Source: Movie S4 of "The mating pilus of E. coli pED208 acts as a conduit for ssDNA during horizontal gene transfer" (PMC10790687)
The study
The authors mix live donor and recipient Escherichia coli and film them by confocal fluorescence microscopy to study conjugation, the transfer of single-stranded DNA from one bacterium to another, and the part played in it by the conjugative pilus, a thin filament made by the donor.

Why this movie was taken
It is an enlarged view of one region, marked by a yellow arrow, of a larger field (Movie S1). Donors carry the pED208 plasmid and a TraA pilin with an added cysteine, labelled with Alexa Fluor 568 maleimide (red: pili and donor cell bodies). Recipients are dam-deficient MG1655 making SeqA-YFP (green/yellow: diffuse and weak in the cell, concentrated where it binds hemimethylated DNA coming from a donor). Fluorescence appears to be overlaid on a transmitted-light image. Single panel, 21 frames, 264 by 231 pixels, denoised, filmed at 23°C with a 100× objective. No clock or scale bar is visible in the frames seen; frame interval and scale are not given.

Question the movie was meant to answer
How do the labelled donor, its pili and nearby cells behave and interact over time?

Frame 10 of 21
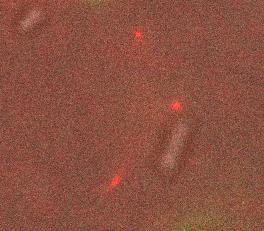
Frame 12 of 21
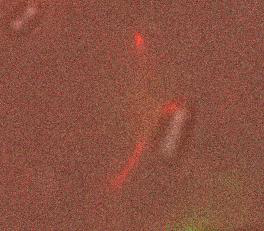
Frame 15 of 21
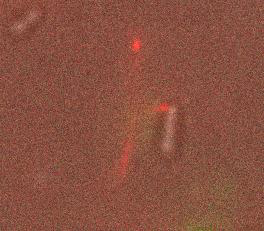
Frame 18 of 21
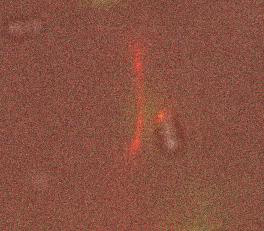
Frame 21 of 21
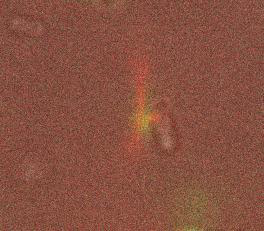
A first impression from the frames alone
Three TraA arms converge on one SeqA-YFP cell with no labelled donor body visible. Frames show two arms becoming one long curved line by frames 17-18 and the third arm joining it in projection by frames 19-21, exactly where SeqA-YFP brightens. No broad, intense TraA-labelled body appears there, although donors in this system label over the whole body. Inference: pili from several donors may gather on one recipient, one bundle may be folded round it, or it may carry shed pili. Any of these would mean a cell can be held at a pilus hub without its donor beside it. The movie stops before the cell passes through focus, so a donor lying deeper is not excluded.

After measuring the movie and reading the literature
Three pilus strands meet at one recipient cell
In one example, three fluorescent strands of donor pilus protein meet, in depth as well as in the flat picture, at one glowing recipient bacterium with no brightly labelled donor seen at the meeting point, but the movie is probably mainly a focus sweep, and shed pili or a faintly labelled donor would look the same.

One event was seen, and what it means is largely untested: the stack ends as the recipient reaches focus, and no donor marker other than the pilin exists.

The three arms are real. With the transmitted-light background subtracted, a red Y is clear from frame 11 and stands out in a projection of Movie S1. The first doubt was that the arms only cross in projection. Best-focus frames answer it: the outer ends peak at frames 7-8 and each arm focuses progressively later toward a junction at frames 19-21, where YFP climbs to 50-53. YFP is still rising at the end, so the match in depth is close but not complete.

This also changes what the movie shows. Across Movie S1 transmitted-light contrast goes from bright to dark and donors sharpen, then turn into rings. I infer mainly a focus sweep, with some time passing because loose cells rotate. The authors' retraction that pulls in a recipient is then more simply a slanting structure seen plane by plane, though motion is not formally excluded.

Is a donor hidden there? Gaps between the arms hold 6-10 in frame 13 and 7-13 in frame 21, while 3 of 3 comparison donors brightened on at least one side before focus. A bright donor beside the hub is unlikely. The evidence has limits: the whole-disc value at the hub overlaps donors several frames from focus, and a faint donor is not excluded. Faint red cells exist, and the paper's own Movie S6 legend describes a donor with a labelled pilus and an unlabelled body. Contact between the polar arm and a cell pole cannot be trusted either, since transmitted-light and fluorescence positions of deep cells disagree.

The event did not repeat. No second donor-less hub appears in the opened movies, and S6 is the only independent comparable field. A candidate in S1 failed on depth and had a labelled donor. S6 shows one strand ending at a YFP cell without a labelled body.

The paper already reports two pili, the recipient and the unseen donor, but not a third arm or shared junction; the page for Fig S5B shows Movie S3 frames instead. F pili are known to network cells and are proposed to persist without active machinery (PMC10076315), and detached labelled F pili occur (PMC13463995). What is left is one example of a recipient at a node of pilus bundles of unknown origin. A deeper stack with an independent donor marker, counted over many recipients, would decide.

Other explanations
1. Faint or unlabelled donor at the hub, the arms being its own pili: about 27%. For: the Movie S6 legend says a donor body is unlabelled in frame 21 while its pilus is labelled; faint red cells exist; donors with several pili are shown in Fig 1. The transmitted-light cell could be it. Against: that cell may equally be the YFP cell, displaced; untested.
2. Bright donor below the last plane: about 12%. For: truncated stack; the paper says the donor is out of plane; a broad red haze grows about 90 native px below the hub (1.8 to 12.4); hub disc value alone does not rule it out. Against: gaps at the hub do not brighten over frames 13-21; the haze is centred elsewhere.
3. Chance crossing at different depths: about 3%. Against: arms share focus at frames 19-21. Motion during the sweep prevents full exclusion.
4. True retraction pulling the recipient, the authors' reading: about 3%. Against: whole-field focus sweep. Not formally excluded, since time also passes.
5. Channel bleed making the junction: very unlikely; arm tips with red 74-88 carry no matching YFP spot.

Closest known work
PMC10790687 (opened, source): same event, read as pili of an unseen donor pulling a recipient; no third arm or hub.
PMC10076315 (opened by passages), the nearest in idea: TEM of an F-pili network linking cells, pili bent near 180 degrees, and a proposal that 'sterile' pili without secretion machinery hold cells together. Differs: fixed bulk samples, no single SeqA-YFP recipient.
PMC13463995 (opened by passages): maleimide-labelled F pili, 1-3 on about half the cells, with detached pili and fragments in wild-type medium. Explains free labelled pili; no recipient hub in the passages read.
Left as new: one labelled example of three strands meeting at the depth of one recipient. PMC12258729, PMC13434634 and PMC5018250 were search hits only.

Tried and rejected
Using transmitted-light position to decide which cell owns the YFP: abandoned, offsets vary. Template registration of S4 into S1: scale near 0.33, weak correlation, so the hub was placed by shape. Second hub at S1 (372, 774): rejected. Whole-disc red as a donor test: inconclusive because arms cross the disc. Two of the comparison donors in a check (910,1152 and 448,887) have two-peaked traces and were not used as clean references. Haze below the hub: not assigned. Physical depth: not computed, no z-step. I did not score every YFP cell in S1 for attached strands, so no hub frequency is given.

